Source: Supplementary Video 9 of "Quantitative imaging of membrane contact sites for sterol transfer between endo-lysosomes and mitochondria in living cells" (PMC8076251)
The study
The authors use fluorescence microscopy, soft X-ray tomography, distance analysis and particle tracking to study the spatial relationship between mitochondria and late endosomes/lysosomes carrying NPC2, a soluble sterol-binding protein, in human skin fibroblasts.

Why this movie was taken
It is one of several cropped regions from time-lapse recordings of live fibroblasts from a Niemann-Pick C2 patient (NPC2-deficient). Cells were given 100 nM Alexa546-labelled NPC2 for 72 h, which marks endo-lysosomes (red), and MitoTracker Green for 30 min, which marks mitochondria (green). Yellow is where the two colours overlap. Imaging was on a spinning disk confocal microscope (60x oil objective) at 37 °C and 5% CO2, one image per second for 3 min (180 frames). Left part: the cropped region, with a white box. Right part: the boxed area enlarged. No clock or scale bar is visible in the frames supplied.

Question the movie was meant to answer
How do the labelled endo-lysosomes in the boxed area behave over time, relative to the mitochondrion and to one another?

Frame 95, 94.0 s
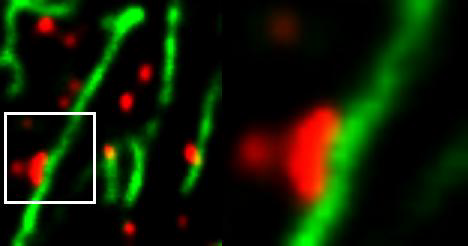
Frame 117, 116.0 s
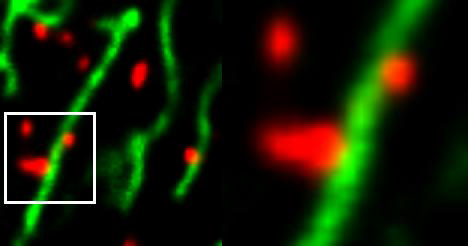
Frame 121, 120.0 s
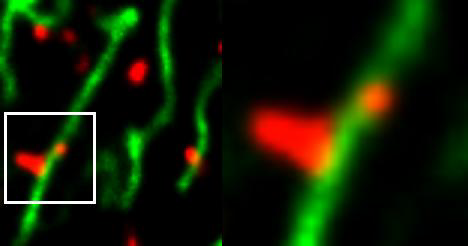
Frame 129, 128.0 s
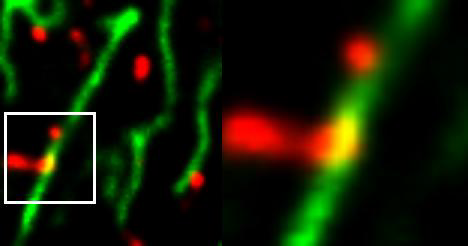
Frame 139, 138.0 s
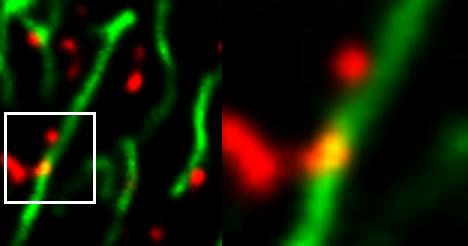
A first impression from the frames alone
The bulk of the NPC2 compartment moves outward and leaves a small piece on the mitochondrion. Seen: until 107 s the mitochondrion-facing body is large and bright and the outer neighbour small and dim. After the merged wedge at 112-120 s the arrangement is reversed: at 122-128 s the large bright body is the outer one, joined by a neck to a smaller part on the mitochondrion. The daughter at 110-112 s had also separated on the mitochondrion. Inference: a tethered patch may hold while motors pull the bulk away, drawing out a neck, so that endo-lysosomes could divide at mitochondrial contacts. Arrival of one or two extra vesicles at 117-122 s could explain much of the reversal.

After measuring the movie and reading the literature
Arriving vesicles largely explain a lysosome size reversal
In one filmed event, two lysosome-like compartments beside a mitochondrion seem to swap sizes within about 15 seconds; adding up the fluorescence suggests the inner one mainly lost a piece that moved along the mitochondrion and the outer one mainly gained arriving vesicles, with perhaps a fifth of the inner material also moving outward.

First, what could not be tested. Clustering of splits at mitochondria needs many events against shuffled positions; tethering and fusion need membrane, ER and content markers. None exists here, and this is one event in one movie.

In NPC2-deficient fibroblasts fed red NPC2, an endo-lysosome sits on a long mitochondrion. The first reader saw a large body on the mitochondrion with a small outer neighbour become a large outer body joined by a neck to a smaller inner one, and proposed that motors pulled the bulk away from a tethered patch, while warning that newcomers might explain much of it.

The change in appearance is real in both panels and after allowing for the clipped red channel. Three events precede it. At frames 111-112 a lobe splits off the inner body along the mitochondrion. At 119-120 a free vesicle (A) runs into the outer end. At 122-123 a faint object (B) at the edge is replaced by an outer tail.

The signal budget follows mostly from these. Neighbour (33), A (29) and an inferred B (13) predict an outer body of 75 (66-83); 93-95 is seen. Newcomers therefore supply about two thirds of its gain. The remaining 18-20 matches a loss of 15-21 from the inner body, about a fifth to a quarter of what it held after the daughter left. So a minor outward shift, or mixing while the two were pressed together, is suggested; movement of the bulk is not. These ranges treat frames as independent; with single-frame scatter most include zero. Without visible arrivals the budget still drifts by about 8%, and if B is only a stretched outer body the unexplained part rises to 31-33. My probability for newcomers plus daughter as the main cause is 0.65.

The first reader's caveat is thus supported, the main inference is not, and 'small piece' is too strong: the inner body is 60-70% of the outer, and at times equal. The daughter's bridge fades to background at 123-124 and returns.

Elsewhere, splits at mitochondria appear in 2 of 3 other movies, a patch left behind in 1 of 3, and the reversal in none. Separations also occur off mitochondria.

The paper reports endo-lysosome fission at mitochondria and says others seem to fuse with this one. Figures 7-10, S8 and S9 do not show the reversal. Lysosomes fusing and then splitting were filmed earlier (PMC5670236). What is left as new is only the accounting of one event.

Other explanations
(1) Fusion and mixing in the wedge (113-122) followed by unequal separation, ~0.2. For: wedge continuous and saturated; shortfall and inner loss match. Against: nothing in these data rules it out; needs a content marker.

(2) Bulk pulled outward from a tethered patch (first reader), ~0.1 as main cause. For: neck at 123-132; inner loss 19-26% of remainder. Against: about a fifth, not the bulk; inner reads 73-85k at 128-130. As a minor contribution it remains open.

(3) Focus or projection, ~0.05 as main cause. For: one plane; total 165-210k; red elsewhere in field also fluctuates (220-257). Against: A and daughter events are visible frame by frame.

(4) Saturation or zoom rescaling, <0.05. Both panels, areas and ceiling-corrected fits agree on the ordering.

(5) Mitochondrial contact sets the split site: untested. No ER, actin or membrane marker; no count against shuffled positions; separations off mitochondria occur.

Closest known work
Nearest, opened: PMC8076251 (source): same cells and label; reports fission at mitochondria and apparent fusion of newcomers in this very video. PMC5670236: SIM of two lysosomes fusing to a changing hybrid that after ~100 s splits into two or three, and lysosomes adhering to mitochondria; not placed on one mitochondrion. Left as new: only the frame-by-frame signal accounting of one event.
PMC11245118 (opened): ER-associated actin/INF2 at endosome and lysosome fission sites; no mitochondrial-site claim in passages read.
PMC8429648 (searched inside): no match for lysosome fission; abstract concerns lysosomes at mitochondrial division.
Abstract only: PMC5412567, PMC9274145 (ER contacts and endosome fission), PMC5026700 (kissing, fusion, lysosome re-formation).

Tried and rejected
My first filing predicted an outer body of 88 using the highest neighbour value and gave 2% accuracy from one frame pair; both withdrawn after resampling. Watershed sums in the zoom: split lines in the wedge arbitrary. Censored fits: shares inside the wedge not unique. A 'static body' brightness control failed because bodies enter and leave that region; the rest-of-field sum was used instead, itself affected by moving bodies. Final separation of the daughter at 112: rejected, bridge persists and returns. Full division at the inner-outer neck by 132: rejected, neck visible. Video 5 as a repeat: patch signal shows no clear change. Searches for fission at mitochondrial contacts: source paper and ER-based work only.

